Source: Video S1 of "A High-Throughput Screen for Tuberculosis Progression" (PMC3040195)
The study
The authors build a robotic injector that puts mycobacteria into the yolk of early zebrafish embryos, then follow infection and drug treatment in the larvae.

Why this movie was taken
It is a sample of the injector at work. The file opens with a title card (names and logos), then shows two panels. Left: side view of the injection needle (a pulled glass capillary) above an agarose grid of hemispherical wells, 1.3 mm in diameter, loaded with embryos; a motorized stage carries the grid. Right: view of an embryo from a camera beneath the grid. The paper injects at about the 16- to 512-cell stage, through the chorion. The inoculum is Mycobacterium marinum (20-40 colony-forming units) in 2% polyvinylpyrrolidone, a polymer carrier. No fluorescence channel is described for this movie; the embryo line and bacterial strain are not stated. It plays at normal speed; no clock or scale bar is given. Whether the two panels are synchronized is not stated.

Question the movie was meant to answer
How does the automated injector operate from embryo to embryo, and what can be seen of the inoculum in the yolk during injection?

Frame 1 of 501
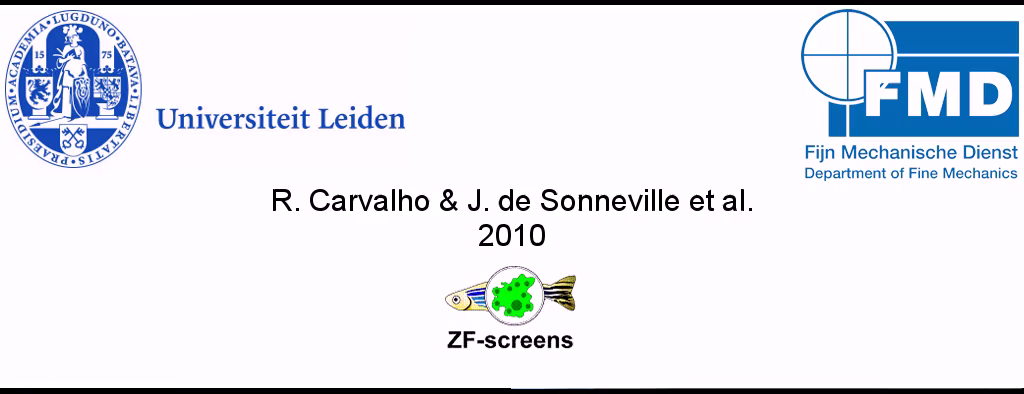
The system is an early zebrafish embryo about to receive a small dose of the fish pathogen *Mycobacterium marinum*, a close relative of the tuberculosis bacillus. At the 16- to 512-cell stage, the dividing blastomeres form a cap on one large yolk cell, and the chorion encloses both. Cleavage is partial: the cells divide while the yolk stays undivided, a store of protein and lipid that feeds the embryo for days. That makes the yolk a broad target that a needle can reach without hitting the blastomeres.

No macrophages exist at this stage, and later ones do not enter the yolk. In other work, *M. marinum* injected there at first stays confined, then from about three days spreads into larval tissues by an unknown route, where macrophages take it up and granuloma-like clusters form (PMC4779130). The polymer carrier probably keeps the bacteria evenly suspended, so that each embryo gets a similar dose. The movie probes delivery: whether the needle crosses chorion and yolk membrane reliably, and whether the inoculum stays as a visible deposit.

No embryo, needle or bacterium is on view yet, only a title card whose fish-and-cell emblem is a logo, not data. The embryos' stage and condition remain unknown.

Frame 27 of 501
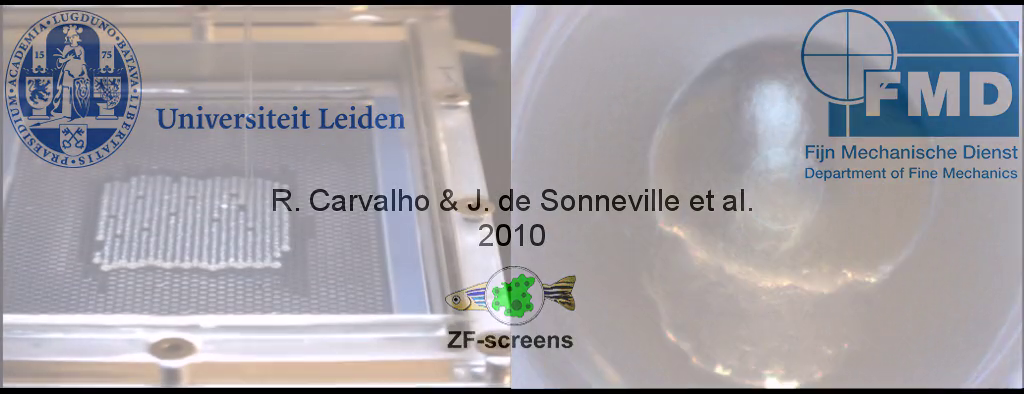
Two embryos in turn come under the needle as the title card fades: translucent eggs packed into a block of agarose wells, with scattered gaps where wells seem empty and the fine capillary above them. Each well holds an egg roughly where the stage expects it, so the injector can probably find the yolk without aiming at each embryo.

From beneath, the scene smears, as expected when the stage carries in a new well, and settles on the first embryo, a rounded yolk cell with a lobe, probably blastoderm, partly overlapping one side. A faint ring is already present near the middle of the yolk; a bright point then appears inside it and breaks into a grainy patch. The scene smears again and the patch leaves with that embryo, so its disappearance says nothing about recovery.

The second embryo is another yolk cell, now with a lumpy lobe beneath a glinting border, probably blastoderm. The patch could be the needle tip denting chorion or yolk, or inoculum; the fading title hides too much to decide. Individual blastomeres are not resolved, so the stage stays unknown, and no deposit in the yolk can be confirmed.

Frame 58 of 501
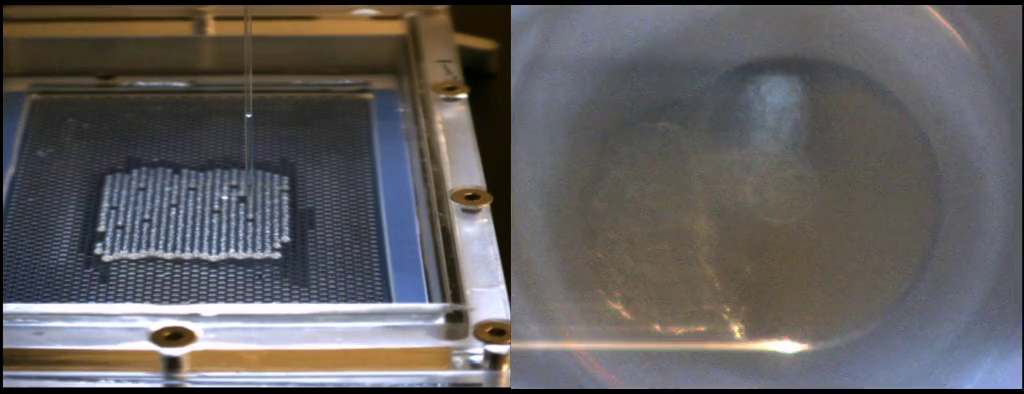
The injector is now running a repeating cycle, and two embryos in a row respond alike. In each, a ring is present on the yolk at arrival; a bright point then opens inside it and widens into a round, grainy patch. In the second embryo the grains fill the ring, roughly a quarter as wide as the yolk cell, and spill past one side. The view then smears as another embryo is carried in.

The side view gives the timing: a bright mark on the capillary drops just as the glint appears, stays down while the grains spread, and rises again before the stage moves. The grains therefore mark the needle's stroke. In the second embryo they look almost unchanged after the capillary has risen, so the needle is not needed to keep them visible. They could be displaced yolk, puckered chorion or yolk membrane, or polymer suspension bending light differently from yolk; a few dozen bacteria would be too small to resolve here.

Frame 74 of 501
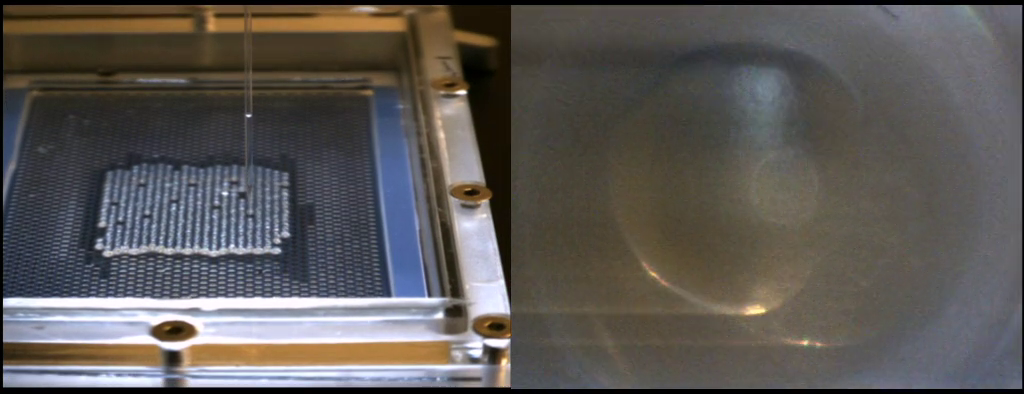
This embryo lies on its side, so its two compartments can be told apart: a knobbly cap, almost certainly the blastoderm with bulging blastomeres at its margin, sits beside a smooth yolk cell. This fits a mid-cleavage to blastula embryo, though the cells cannot be counted.

The needle's axis meets the yolk close to the cap. As the capillary lowers, a bright point flares inside a faint ring and breaks into glinting grains that fill much of the ring. The grains contract slightly as the capillary rises, but they remain until the next embryo slides in. The cap and yolk outline hold their shape, so the yolk cell takes the intrusion without visible collapse or leakage. The flare probably marks the tip pressing through chorion and yolk membrane, with light scattered by disturbed yolk, injected fluid or both.

The ring is there before the needle lowers and stays put while embryos change beneath it, so it is more likely an image of something overhead than a droplet from this stroke. Grains that outlast the needle could be inoculum or a lasting pucker; this view cannot separate them.

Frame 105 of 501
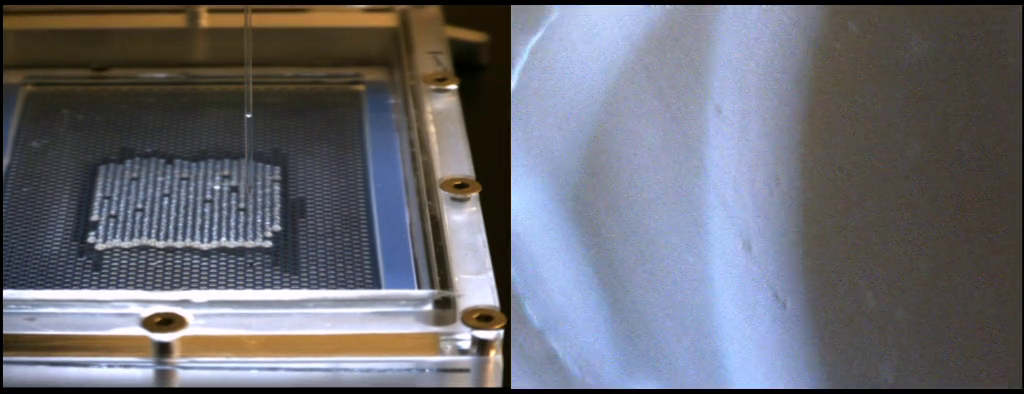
One more embryo receives the needle, and then a host-free site at the end of the row shows what the needle does without an embryo. The embryo lies on its side, its smooth yolk cell next to a mottled lobe that is probably the blastoderm. Near their junction, but over the yolk, a bright point within the ring breaks into several glinting grains that remain after the capillary rises, while the embryo's outline holds.

At the host-free site, the needle tip shows as a small flare with short creases, without ring or grains. The ring therefore needs the embryo, probably with the yolk acting as a lens. A rounded outline then grows beside the tip while the needle stays still, and it is still there once the flare has vanished with the lifted needle. Growth at a stationary tip fits polymer suspension being expelled; a crack opening in the gel is less likely. The bacteria themselves are unresolved. So the injector works by position, whether or not an embryo is there, and leaves material behind. Whether it leaves the same in yolk is not shown.

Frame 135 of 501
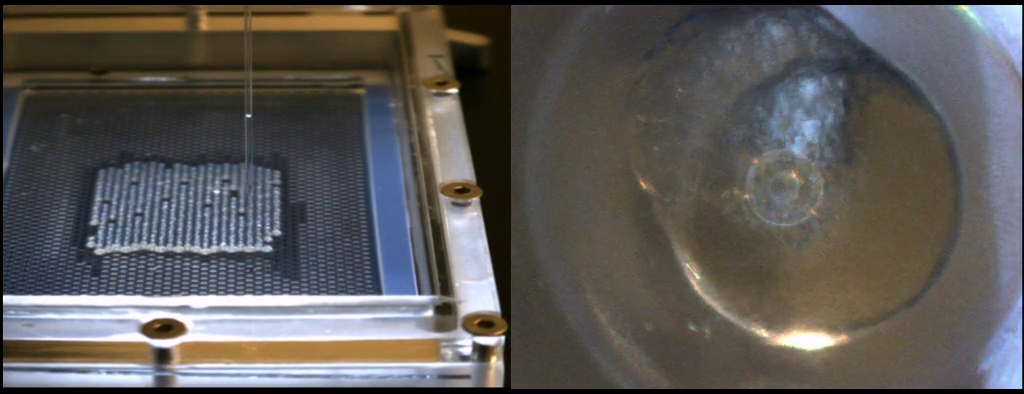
The needle now meets two very different materials on the same axis. As the grid turns into the next row, it presses on bare agarose between wells: a dark hollow with a glint opens and enlarges while the pale bands beside it bulge outward, and the bands straighten as it leaves. That looks like a soft gel giving way and springing back. A small lobed streak appears beside the hollow during the stroke and stays after the needle has gone, so not everything recovers; it is probably expelled suspension, or a track in the gel.

The next embryo holds its smooth, rounded yolk outline under the needle, with a knobbly, mottled cap, probably blastoderm, tilted over one side. Here the ring is back on arrival, with nested circles already inside it; a glint and scattered grains follow as the needle lowers, some beyond the ring. No such ring formed in agarose, so it probably depends on the embryo acting as a lens. The capillary rises before the embryo leaves, and some grains remain with the circles. They may be a pucker left by the needle or retained inoculum.

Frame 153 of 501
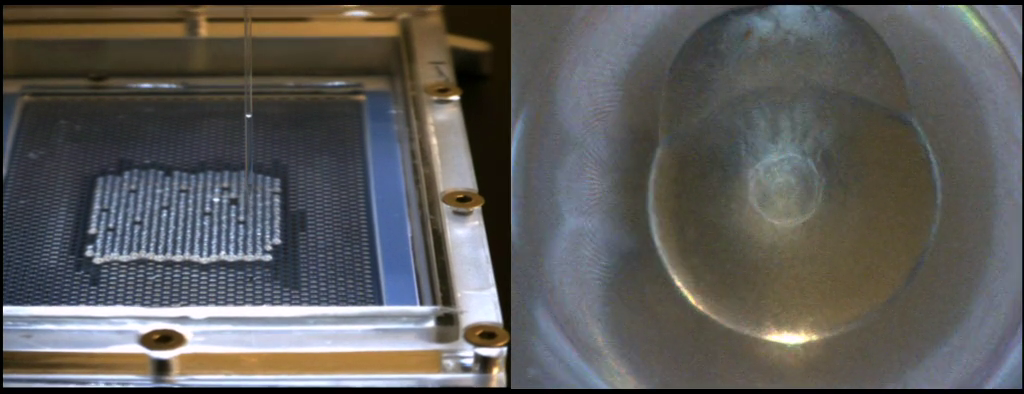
The yolk of the next embryo takes the needle while keeping its outline. It arrives with the ring already in place, and only as the capillary lowers does a glint appear inside beside a dark hollow, brighten, and break into grains reaching past the ring's edge. The grains are still there after the capillary has risen, so they mark a change the needle leaves behind: a puckered chorion or yolk surface, displaced yolk, injected fluid, or several of these. Another embryo then arrives, its translucent cap, probably blastoderm, beside the yolk; it too shows the ring before any flare.

A ring that precedes the flare, and looks the same with the needle up or down, is unlikely to be injected fluid, a dent or the moving tip. Since the host-free sites lacked one, it is more likely some overhead part, perhaps the wide upper capillary or the lamp, imaged through the yolk, which acts as a lens. The pale streak above it keeps its direction even though this next embryo's probable cap lies opposite, so the streak is probably refracted light rather than blastoderm.

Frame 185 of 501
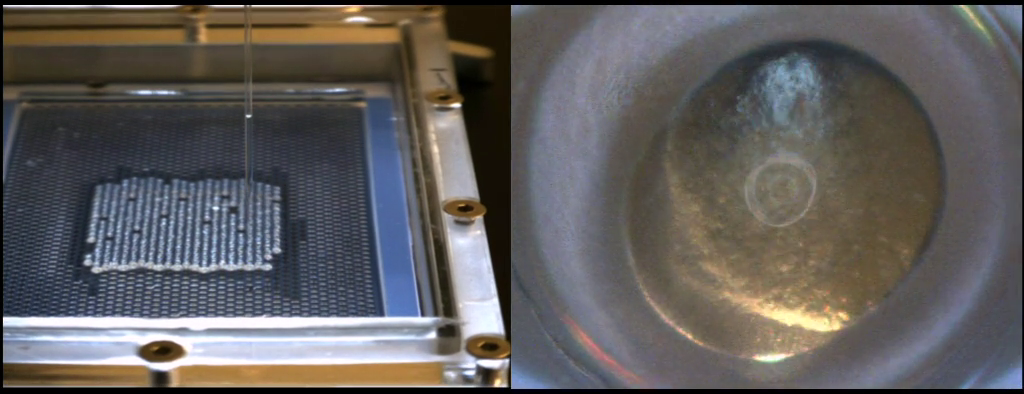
The injector reaches yolk in two more embryos despite their different orientations. In the first, whose cap looks smooth, a dark hollow opens inside the pre-existing ring and grains then spread past one side. The next embryo's cap lies opposite and is lumpy with glinting points, probably bulging blastomeres lit obliquely; its yolk gives the same sequence: ring, single glint beside a hollow, then a wider scatter of grains. In both, the disturbance spreads toward the same side while cap and yolk outlines hold, so it probably follows the needle's approach or the direction in which fluid leaves it.

In both embryos the capillary rises shortly before the stage moves, and the grains are as strong afterward as during the stroke. The disturbance is therefore not just the tip in focus. It may be lasting yolk or chorion deformation, injected fluid or both.

A third embryo arrives with the ring already crisp and no grains, so the ring does not need a stroke. Its granular cap overlaps the yolk obliquely, perhaps tilted toward the camera, which would leave yolk exposed to the needle above.

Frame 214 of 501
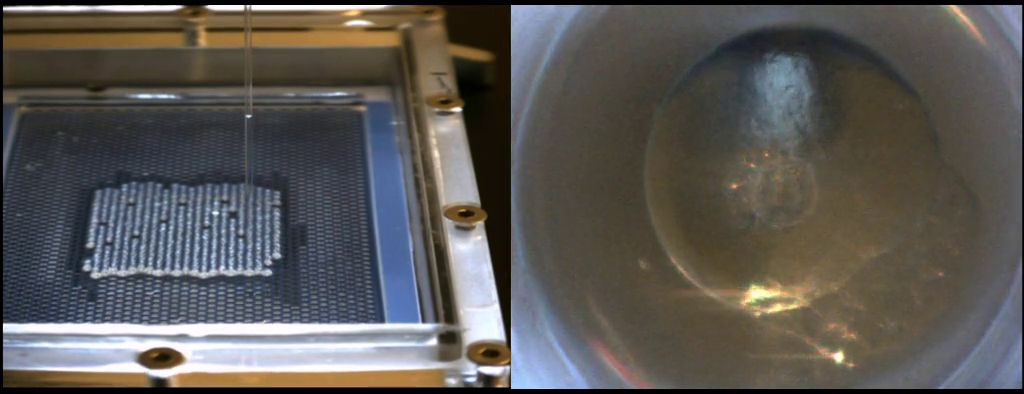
Two more yolk cells take the needle without visible collapse. In the granular-looking embryo, the ring first fills with faint grains, which then brighten and spread just past one side before the grid moves on. The next embryo has a smooth yolk and a lumpy, glinting lobe to one side, probably the blastoderm. Its ring is also intact before a dark hollow and scattered grains appear on the same side as before. The shared direction despite different embryo poses again points to the needle rather than to embryo anatomy.

In the second embryo, the grains stay as strong after the capillary has lifted, and are still there as its brightest highlights begin to streak with the stage's movement, while the ring has become faint and broken. So the disturbance outlasts the needle in this yolk too, at least for the moment before it is carried off. Retained inoculum would do this, but so would a puncture that stays puckered or yolk granules left displaced, and nothing here labels the fluid.

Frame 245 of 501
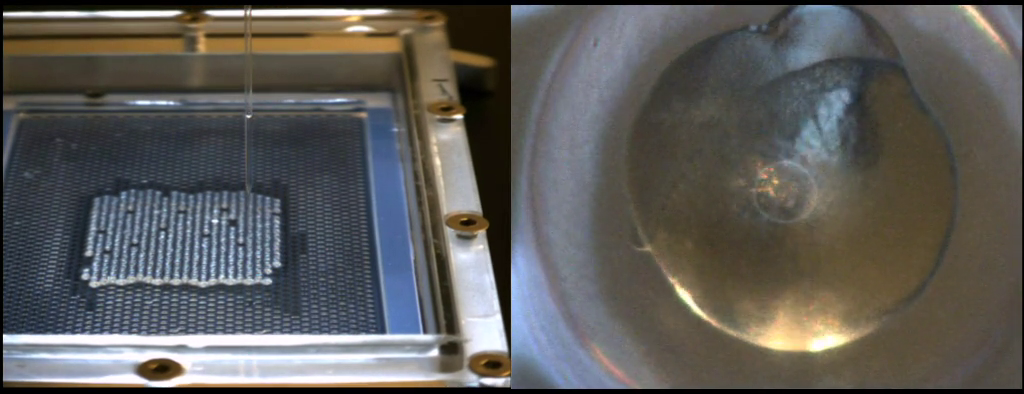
Two embryos at apparently different stages take the needle in the same way. The first has a scalloped cap of many small bumps, the clearest blastoderm so far, with blastomeres that have probably been through several rounds of cleavage. The second instead carries a few broad, smooth lobes parted by a deep notch. That fits large early blastomeres separated by a cleavage furrow, so it may be younger than the paper's 16-cell minimum, or it may be delayed, unfertilized or abnormal; one view cannot decide.

In the first yolk, a small inner circle appears within the existing ring before grains gather at one edge. This is probably the tip or the dent it makes, since the outer ring hardly changes. In the second, a single glint breaks into grains past the same edge as before. Both yolk outlines hold, so the yolk cell tolerates entry whatever the cap's state. In both, the grains remain after the capillary lifts and until the stage moves, so a lasting local change is shown, but not whether it is inoculum.

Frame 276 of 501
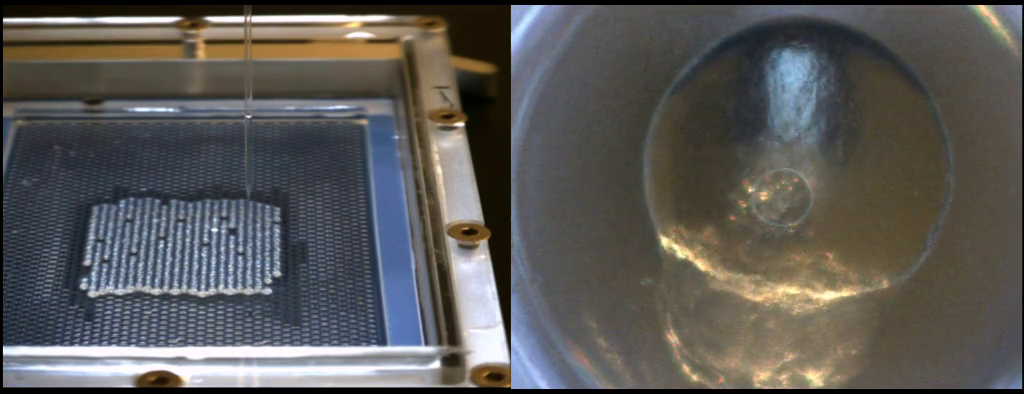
Two more yolk cells take the needle, and their differences help separate optics from injury. In the first, a broad translucent cap, probably blastoderm tilted toward the camera, overlaps the yolk. Its ring is visibly smaller than in the embryos before and after, and it gives only a pale streak and weak grains beside the ring before it is carried off. A ring whose size varies with the embryo supports the yolk-as-lens reading, although focus could contribute.

The second embryo has a smooth yolk and a clear lobe, probably blastoderm, beyond a ragged glinting border. Its ring appears first; as the capillary lowers, grains cluster inside and scatter past the usual side. Meanwhile the border creeps toward the lobe, then moves part of the way back as the capillary rises. The soft yolk is probably displaced by the needle, by injected fluid or by a small roll of the embryo, and recovers only partly in view. It does not visibly collapse or leak. The grains remain after the lift, but a label would be needed to call them inoculum.

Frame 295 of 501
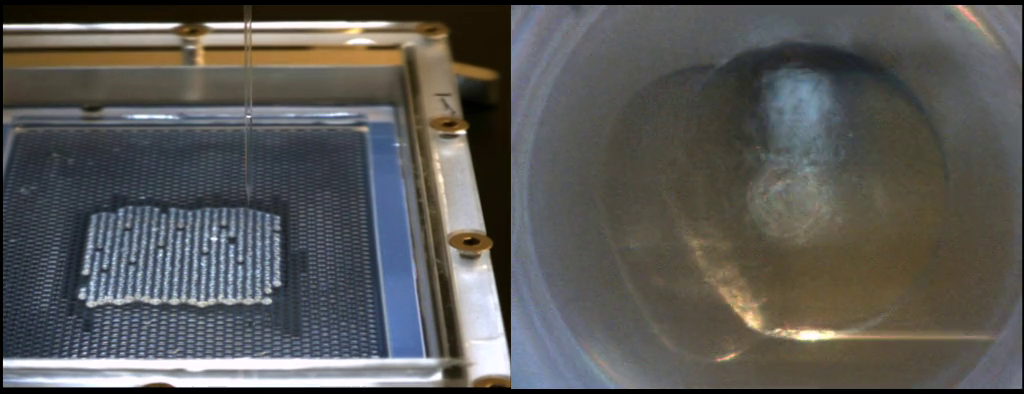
The yolk cell of this embryo bends under the needle and then partly recovers. Its cap is a mosaic of many small, angular cells, clearly blastoderm and probably in late cleavage or early blastula, within the paper's range. The needle's axis meets the yolk off-centre, close to this cap, and the ring there is oval before any glint appears. An oval image is what a curved yolk would give of something round seen off its centre, so it supports the lens reading.

A glint then breaks into grains with fine radiating creases, as if the surface puckers around the tip, while the yolk's bright rim beside the cap dims. The rim brightens again just as the capillary lifts in the side view, and the grains draw in toward the ring but remain. Pressure on the yolk eases with the needle, while the remaining grains could be disturbed yolk, a lasting pucker or inoculum. The next embryo is arriving, with its probable cap to the side and only a hazy disc on the needle's axis.

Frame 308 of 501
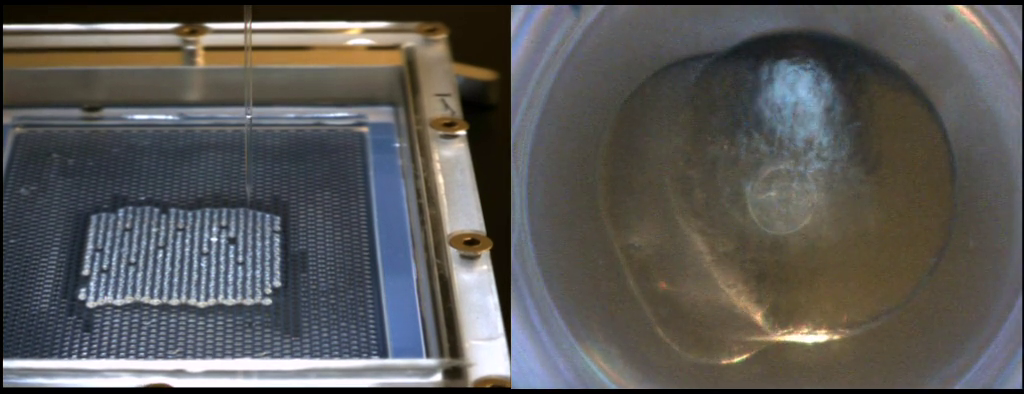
The yolk cell of this embryo yields to the needle and partly relaxes while still in view. As the capillary lowers, a glint and grains break out inside the ring and the pale streak beside it frays. At the same moment the yolk outline broadens slightly, as a soft body of nearly constant volume should when pressed from above. Its bright border with the smooth translucent lobe, probably blastoderm, dims.

Recovery comes in two steps. Much of the glint and grain brightness fades while the needle is still down, until the ring holds little more than one short line. The lower margin moves about halfway back only when the capillary rises, while the border stays dim and the streak still looks ruffled. The shape change therefore follows needle pressure, but the fading does not; membrane settling around the tip, or fluid dispersing, could explain it. The ring outlasts both, as an overhead image through the yolk would. No distinct deposit appears, but a dispersed or clear one could be invisible.

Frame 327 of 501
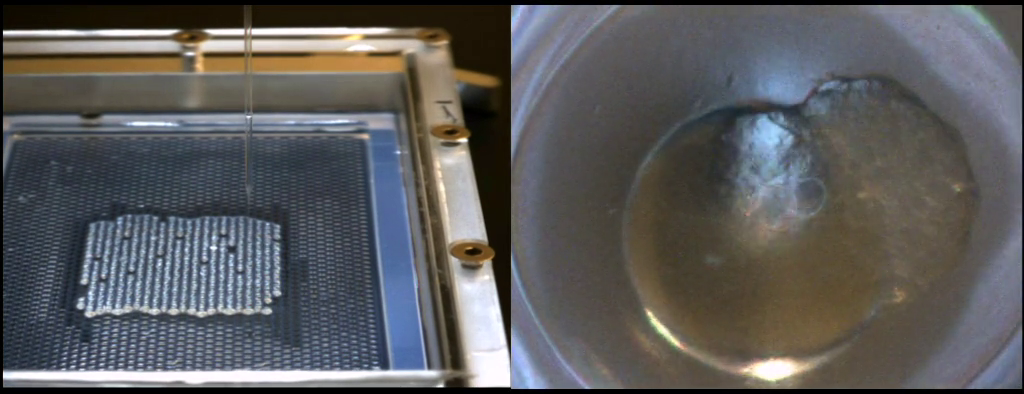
This yolk cell takes the needle with almost no change of shape. The embryo lies on its side, with a nearly straight border between yolk and a finely textured lobe, probably the blastoderm. A small inner circle sits within the ring first; a glint beside a dark hollow follows, and grains then break out along one edge and beyond it. The border and yolk outline hold throughout, so the deformation stays local, unlike the previous yolk's broadening, perhaps because the needle presses less deeply or this embryo is better seated. The grains are undiminished after the capillary lifts, also unlike the previous embryo, where they faded early.

The stage then steps on by one well to a new embryo, with a lumpier cap and a deep notch beside the yolk. Two overlapping circles now lie close to the probable cap: one faint and one smaller and sharper. They are there before the needle lowers. Yolk and cap probably bend light differently and split one overhead image in two, which fits the lens reading. Inoculum in the first yolk remains unproven.

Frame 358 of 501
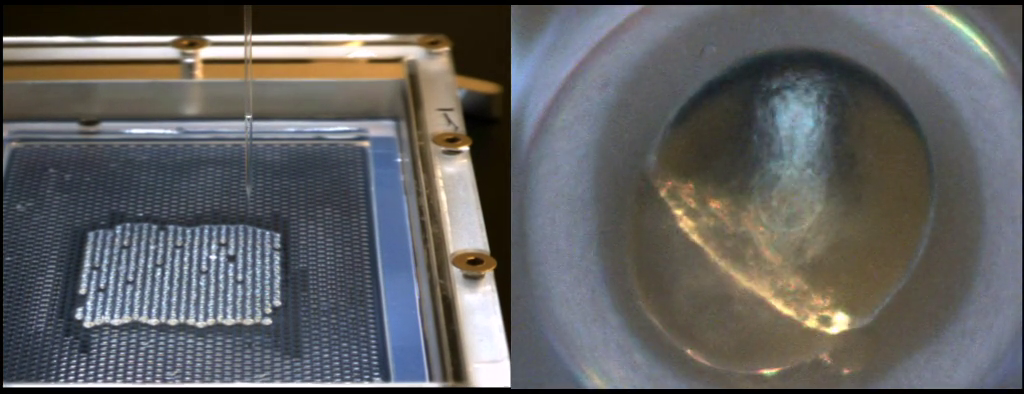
The first yolk cell's surface dimples under the needle more plainly than in any embryo so far. As the capillary lowers, a dark hollow opens on the needle's axis, with creases radiating from it as a flexible membrane would pucker around a tip; it then gives way to a broad patch of grains, while yolk and notched cap keep their outlines. The patch is still as grainy after the capillary has lifted. The small sharp circle beside it keeps its size and place and gains its own glint. Because it preceded the hollow, it is unlikely to be inoculum from this stroke and is more likely a second refracted image.

The next embryo has a scalloped blastoderm. Its yolk shows the ring, then a glint beside a hollow, then grains mostly within the ring, which dim before the needle lifts. Local disturbance therefore varies in both extent and lasting between embryos. A third arrives with its yolk–cap border already glinting but no flare in its faint ring, so border glints alone do not indicate injection. What the lasting patch holds, folded membrane or inoculum, is not shown.

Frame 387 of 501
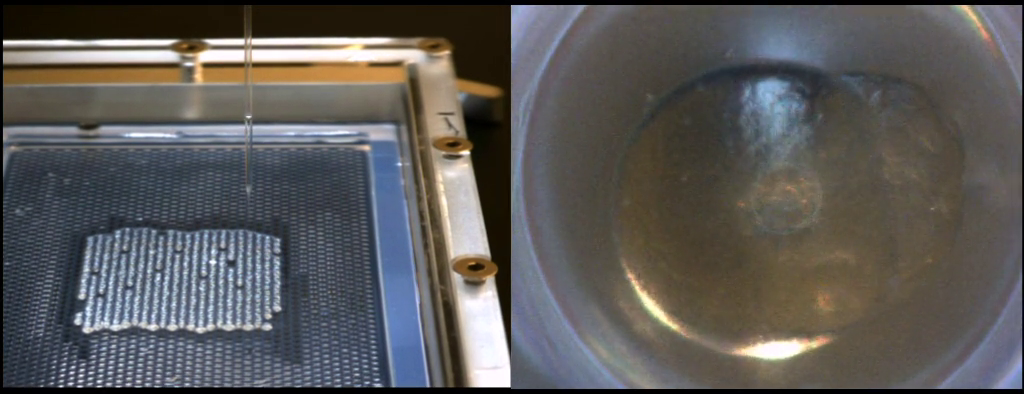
Two more yolk cells deform locally under the needle, and the second partly relaxes while still in view. In the first, a glint beside a dark hollow opens inside the pre-existing ring, then an arc of grains breaks out along the usual edge and beyond, and it remains after the capillary lifts. Meanwhile the glinting band along the yolk–cap border thins. Since the whole outline holds, the needle's push probably tilts this border slightly and changes how it catches light, rather than tearing it.

The next embryo has a low, mottled lobe beside the yolk, probably blastoderm, with a shallow notch between them. Its ring is faint on arrival; grains then appear, mostly within the ring. The yolk's bright rim, two arcs on arrival, joins into one while the needle is down. As the capillary rises the grains dim and the rim parts toward two arcs again. That reversal, in step with the needle, fits elastic recovery as pressure eases, though lighting changed by the needle could contribute. Some grains persist, and no distinct deposit can be separated from them.

